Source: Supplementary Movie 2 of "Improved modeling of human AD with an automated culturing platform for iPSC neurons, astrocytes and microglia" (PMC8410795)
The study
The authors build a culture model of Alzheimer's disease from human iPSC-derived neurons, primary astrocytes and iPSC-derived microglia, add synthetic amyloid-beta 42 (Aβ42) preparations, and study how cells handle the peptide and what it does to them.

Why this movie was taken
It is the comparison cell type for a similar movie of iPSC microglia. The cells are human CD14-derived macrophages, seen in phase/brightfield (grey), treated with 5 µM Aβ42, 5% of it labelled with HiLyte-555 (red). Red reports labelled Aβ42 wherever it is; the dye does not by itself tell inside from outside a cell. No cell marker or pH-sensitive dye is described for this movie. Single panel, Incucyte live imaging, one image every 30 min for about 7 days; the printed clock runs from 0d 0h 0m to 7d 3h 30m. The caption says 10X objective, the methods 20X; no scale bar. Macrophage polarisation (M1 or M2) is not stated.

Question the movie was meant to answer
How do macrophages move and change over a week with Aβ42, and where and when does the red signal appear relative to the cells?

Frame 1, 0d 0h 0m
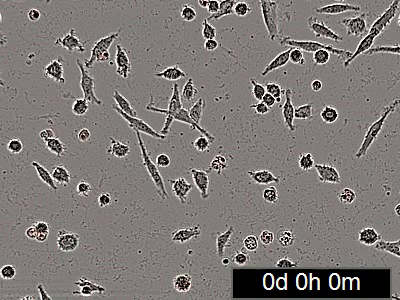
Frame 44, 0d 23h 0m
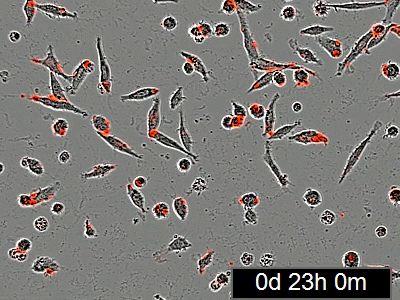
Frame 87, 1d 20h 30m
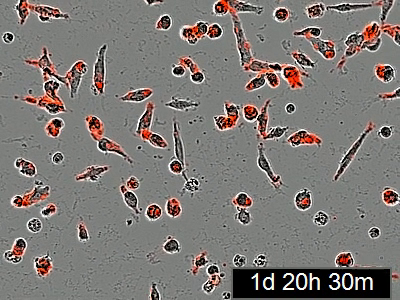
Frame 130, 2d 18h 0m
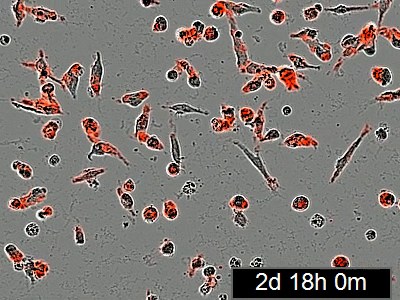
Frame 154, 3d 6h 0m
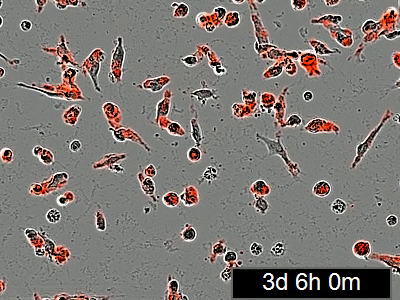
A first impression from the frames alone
Cells stop changing places after about the first day, although protrusion continues all week. Seen: between 0h and about 20h30m spindles and round cells change neighbours and positions, for example as the central groups assemble and a new spindle arrives below the central cluster. From about 1d 6h30m nearly the same constellation of cells can be recognised to 7d 3h30m. Later activity is mostly processes swinging, extending and retracting from fixed cell bodies, with a few exceptions such as the bridging cell. The arrest coincides with bright loading but also includes sparsely labelled cells, so it does not look like a simple effect of each cell's own load. Inference: this could be a population-wide switch from translocation to anchored probing, caused by peptide on the substrate strengthening adhesion, a secreted signal, or settling in culture. The notes stress continued remodelling and do not separate it from loss of translocation.

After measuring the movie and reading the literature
Macrophages stall over a day of amyloid exposure
In one film, human macrophages given labelled amyloid slowed gradually over about a day and a half and then stayed in place for the rest of the week; whether amyloid caused this, and whether the stalled cells were dying or only anchored, cannot be told without untreated cells or a death stain.

No untreated macrophages, viability dye or membrane marker accompany this movie, so neither the cause of the stall nor the state of the stalled cells can be settled. What can be settled is the movement itself, in one field of one well.

The macrophages begin motile and stop changing places. With stage jumps removed by registering on debris, silhouettes six hours apart overlap by 0.72 at first and by 0.90 or more after about a day. Net moves over 6 pixels in 12 hours fall from 12 of 89 track windows before 24 hours to 21 of 594 afterwards. The decline is gradual, centred near 19 hours.

Protrusion is less simple. Over six hours, newly covered area falls from 6.2% to about 1% and stays low. Over half an hour it dips fourfold but later recovers to half or more of its first-half-day level. That pattern fits brief extension and retraction from fixed places, as the first reader proposed, although these small areas are sensitive to jitter. Against lively probing everywhere, 70% of 132 cell patches are nearly unchanged over six hours in the last half day, against 3% of 92 at the start. Patches are not cells, and I have no clean count of active cells. Individual cells do extend strongly on days five to seven.

Cause remains open. Red rises in cells at about the time of the slowdown, but bright and dim cells stall alike, and later brighter cells move slightly more. Background red steps up across a 1.5-hour clock gap at frames 8-9 in both movies, so peptide was probably added then, yet motion does not step. Microglia on the same clock also slow at a similar hour, which favours a shared culture effect, but they stay much more mobile.

The paper already calls these macrophages relatively stationary and says they appear to die after taking up peptide. Loss of vitality in many cells is my leading account at about even odds, with settling and anchored probing as live rivals. The remaining new part is the time course.

A follow-up lead is that red deposits barely move: 93% of 4860 red pixels at 36 hours remain red at 168 hours, and in three regions chosen by eye grey parts move beside fixed red. Amyloid pinning cells would explain this; so would aggregates inside dead cells. Supplementary Fig. 9 shows amyloid beside cell bodies, but its legend calls it intracellular. Vehicle wells, a viability dye and quenching of outside fluorescence would decide.

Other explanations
1. Settling after thaw and seeding, independent of peptide (25%). For: gradual, dim cells stall equally (0.64 vs 0.62 px at 24-36 h), microglia slow at a similar hour. Against: only the temporal match with red loading. Cannot be excluded.
2. Living population changed from translocation to anchored probing, the first reader's view (about 20%; may overlap with the best account). For: short-lag new area partly recovers while 6-h net change stays low; three regions examined show grey parts moving next to fixed red. Against: texture freezing and the net fall in new area. No clean count of probing cells.
3. Handling at frames 8-9 (<5%). The clock jumps 3h30 to 5h30 and background red steps up in both movies, so peptide was probably added then (inference). 1-h overlap does not step: 0.85-0.88 before, 0.83-0.88 after.
4. Drift, focus or display artefact (<3%). Registration, threshold and contrast checks are against it, and the method sees strong motion in microglia. Debris correlation is lower in the first 12 h (0.70 vs 0.85), so early motion and early texture change are somewhat inflated. Red overlay also dominates texture in bright patches.

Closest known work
PMC8410795 (source; passages opened, figures above viewed): same cells, low motility and apparent death. What is left as new: the time course, i.e. cells begin motile and stall with midpoint near 19 h, independent of each cell's load.
PMC6054753 (passages opened; nearest outside paper opened): fibrillar Aβ spots raise adhesion of mouse microglia but also raise transwell migration; different cell, peptide form and endpoint; it supports adhesion, not arrest.
PMC5327471 (search abstract only): electron tomography of Aβ deposits and cell surfaces; no motility.
PMC3846803 (search abstract only): scavenger receptor A, oligomeric Aβ uptake and matrix adhesion.
From memory, untested: CD36-dependent migration arrest; microglial adhesion to fibrils.

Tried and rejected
Registration on cells, replaced by debris-only. First overlap, new-area and excursion measures were affected by borders or timestamp; overlap and new area were redone, the excursion count was not. Per-cell load as cause of arrest: not supported. Step at the plate pause: absent. My earlier statement that protrusion simply falls six- to tenfold with movement was too broad: it holds for 6-h net area, not for half-hour or 1-h area. Microglia texture analysis had few early patches and stopped at the last window. Searches 28-30, 33-35 and 38 found nothing closer.

